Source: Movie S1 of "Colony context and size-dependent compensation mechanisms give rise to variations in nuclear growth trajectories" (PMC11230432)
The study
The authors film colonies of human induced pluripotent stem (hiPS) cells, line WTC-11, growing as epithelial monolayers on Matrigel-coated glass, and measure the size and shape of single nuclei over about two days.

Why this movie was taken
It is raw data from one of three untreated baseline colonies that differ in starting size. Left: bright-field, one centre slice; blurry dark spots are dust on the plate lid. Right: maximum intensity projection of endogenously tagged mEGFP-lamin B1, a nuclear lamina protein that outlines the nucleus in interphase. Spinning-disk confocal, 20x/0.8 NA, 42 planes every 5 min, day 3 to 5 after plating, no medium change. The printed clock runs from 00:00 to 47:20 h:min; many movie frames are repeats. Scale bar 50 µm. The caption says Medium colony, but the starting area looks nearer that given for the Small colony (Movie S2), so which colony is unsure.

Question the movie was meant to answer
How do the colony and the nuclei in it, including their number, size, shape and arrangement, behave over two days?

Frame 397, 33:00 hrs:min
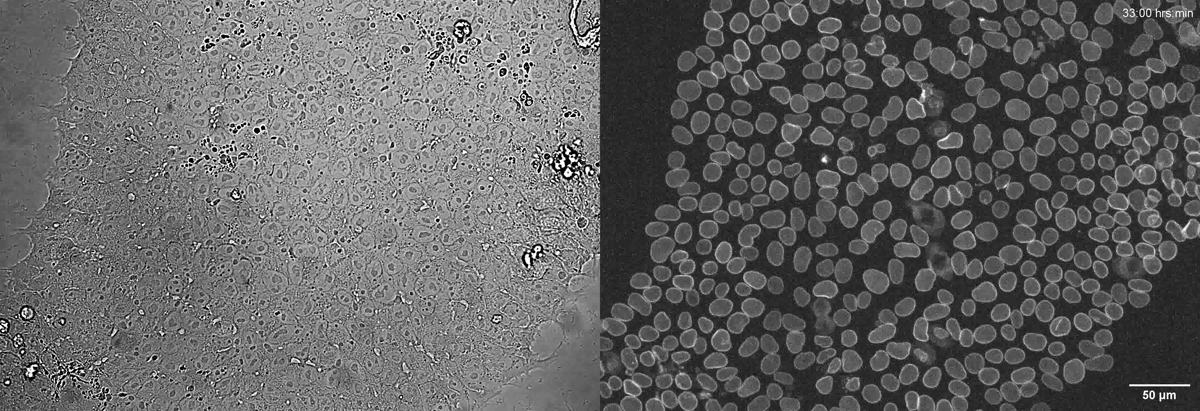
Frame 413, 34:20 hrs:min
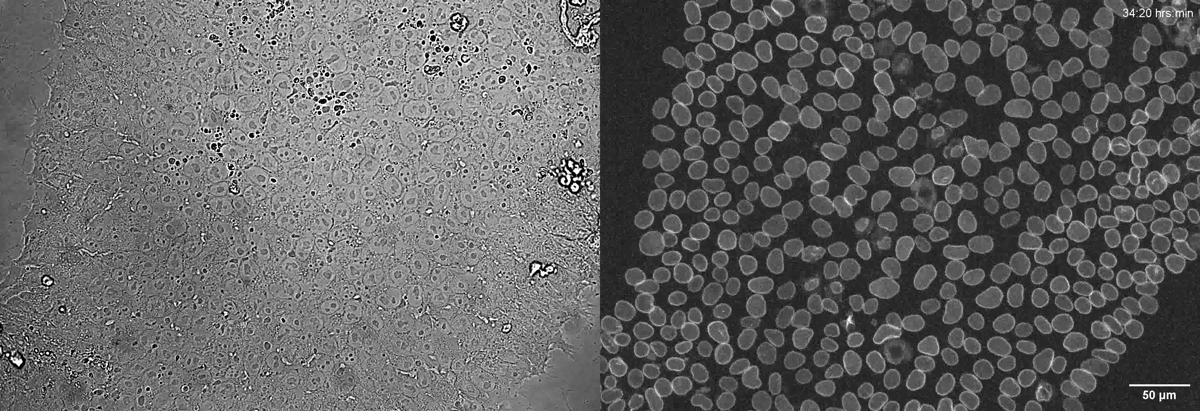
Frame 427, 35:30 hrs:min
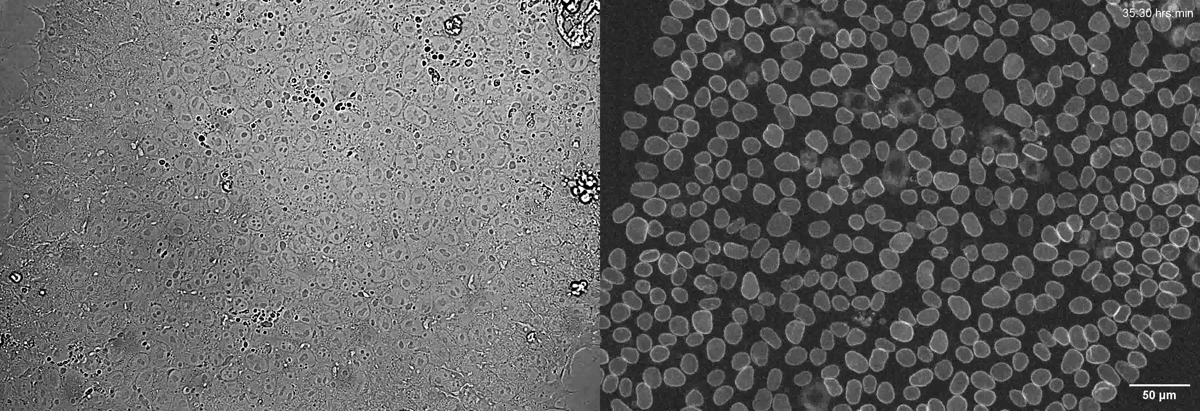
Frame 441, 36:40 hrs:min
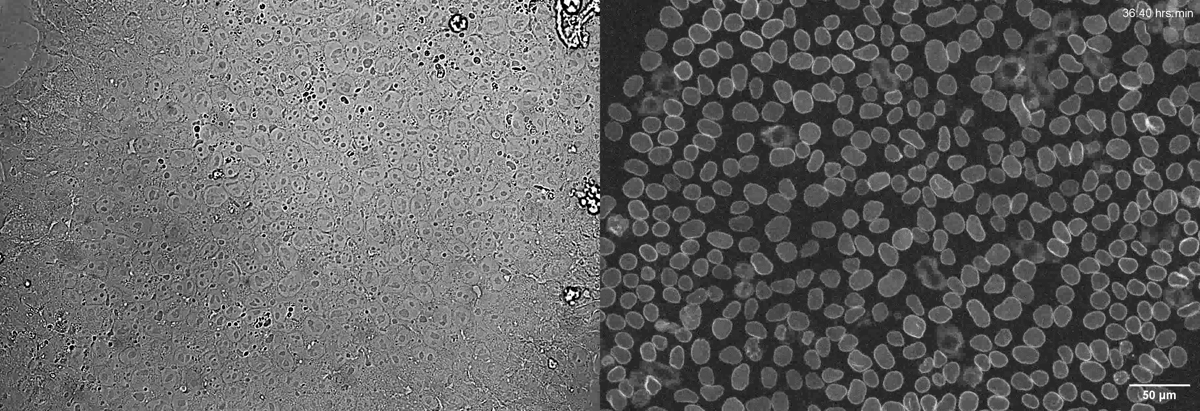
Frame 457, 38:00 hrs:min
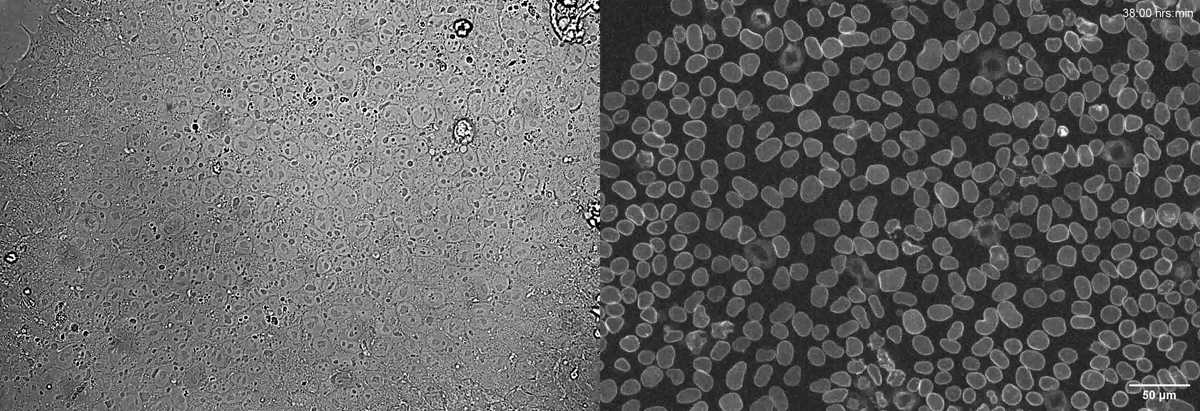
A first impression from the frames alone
Mitoses cluster around a recent cell-death site one to three hours after the debris appears. Seen: lamin-bright fragments and dark granules lie in the upper-central interior at about 33:00-34:20. By 35:00-35:30 several lamin B1 hazes, many with dark centres, lie around the same patch, and more follow up to 36:40. Smaller cases recur: a nucleus touching debris disperses between 41:00 and 41:20, a haze lies among granules at 42:55, and two hazes sit against flecks at 46:15. Known: in other epithelia, dying cells can release mitogenic signals, and stretch can push G2 cells into mitosis through Piezo1. Inference: local death may trigger division next to it, by signalling or by stretching neighbours into the vacated space. Chance overlap, relatedness of the cells, or debris that itself comes from failed mitoses could look the same.

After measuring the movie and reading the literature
Dividing cells near a dying cell: coincidence
A group of stem cells did divide together near two dying cells, but the ten that could be traced back had been born near one another 15 to 18 hours earlier and divided on schedule, and around 37 deaths in three colonies divisions were no more common one to three hours later than elsewhere.

First, what could not be done: no perturbation, so cause is untested, and the deaths and mitoses are my own calls, not the authors' annotations.

Cells that die in an epithelium can prompt neighbours to divide, so a burst of mitoses beside fresh debris deserves a check. The scene is there. Two cells die in the upper-central interior: dark granules appear in bright-field while a bright nucleus breaks into lamin fragments, near frames 386 and 399. Between frames 409 and 437 many cells in this patch lose their lamin shell. Others there were already in mitosis at frames 389-394, before the second death.

Does it generalise? I applied a haze detector to all three raw colonies and kept 37 granule bursts in which the paired images showed death. Within 50 um and one to three hours after death there were 62 mitoses against 64.1 at random tissue sites; within 33 um, 28 against 28.4. By colony the 50 um counts are 16/22.6, 14/15.3 and 32/26.2; the last leans towards the reader's idea but is not significant (p=0.15). Effects below about 25-30% remain possible.

Why did these cells divide together? The segmentation movie colours nuclei by track, so I followed colours backwards. Ten of 17 events had tracks over 14 hours. All ten began at frames 202-240 in the same patch and divided 14.6-18.2 hours later, mean 16.3, against the paper's 15.6 +/- 1.9. The birth window holds 17 tracked births, where other births have a median of 4.5 around them, though I chose that window knowing the answer.

A trigger should shorten the cycle. Near any of 12 deaths in this movie it did not: seven cells dividing one to three hours later within 50 um averaged 16.1 hours against 15.3 for the rest.

Some results cut against a bland account. The patch is unusually dense in tracked divisions (1 of 74 comparison windows matched it). Mitoses pair up at 15-30 um about twofold over shuffled times, partly through double counting. Sisters explain little of it: 3 of 28 close pairs.

The paper removes dying cells and does not test this link in the text passages, Figures 1, 2, 3, 5 and 7, or Fig. S6. Death-induced division is published in other epithelia (abstracts); the nearest paper I opened reports ERK waves from dying colon cells. In these three colonies a one-to-three-hour link is not supported. A 3-4 h excess (26 against 15.0) is one of 48 uncorrected tests and only a lead.

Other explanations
(1) Death-triggered mitosis by signal or stretch, about 5%. For: 5 mitoses in the right window near one death, an excess in Movie S3 that is not significant, and published precedents. Against: 62 against 64.1 events pooled over 37 deaths, and no shortening of the cycle near deaths. An effect below roughly 25-30%, or one confined to the Large colony, is not excluded; the cycle-length test has only 3-12 cells. (2) Independent mitosis-mitosis clustering. Pairs 15-30 um and under 30 min apart are 1.75, 2.21 and 1.99 times the time-shuffled expectation, part of which may be one mitosis or its two daughters counted twice. Sister synchrony is weak in my tracing: 3 sister-like pairs among 28 fully tracked close pairs within 1 h. This counts against close kinship as the explanation, so the cohort is described as born near each other, not as one family. (3) Debris made by failed mitoses: possible for some deaths (Fig. S6: 21 of 42 long-cycle dividing nuclei had daughters that died at or soon after mitotic exit), but both patch deaths show granulation together with a fragmenting lamin-bright nucleus. (4) Detector false positives on debris, seen in Movies S2 and S3: would inflate, not hide, an association.

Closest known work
Nearest opened: PMC9499537 (keyword reading): apoptotic cells launch ERK waves in human colon monolayers that guide neighbour movement. Same: neighbours respond to a death. Differs: tissue, and signalling and movement rather than mitosis timing. PMC10878516 (keyword reading): mitoses in iPSC colonies, median cycle about 15 h, mitotic rate independent of distance from the edge; no test around deaths in the passages read. PMC11230432 (source, keyword reading): same movies, deaths excluded, no coupling test. Abstracts only: PMC6400930 (dying stem cells release Wnt8a-bearing apoptotic bodies that stimulate neighbours to divide; the proposed idea, already in print), PMC11578469 (Mif on apoptotic vesicles, compensatory proliferation via ERK), PMC10530101 (stretch promotes mitosis through Piezo1 and ERK), PMC7018508 (correlated cell cycles within lineages). What is left as new: only a negative count for 37 deaths in three hiPS colonies.

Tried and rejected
A first bright-field granule threshold responded to illumination and texture and was replaced by a difference-of-Gaussians burst finder; candidates were accepted or rejected by eye from image strips before mitoses were counted around them. Some accepted deaths, mainly in the Large colony, are less certain. Registering S4 at equal x and y scale failed; the movie is squeezed vertically, and correcting that gave r=0.78-0.80. Sister synchrony as the main explanation was dropped (3 of 28 pairs). Repeated tracks inflate close mitosis pairs, so a check was not taken as evidence of signalling.

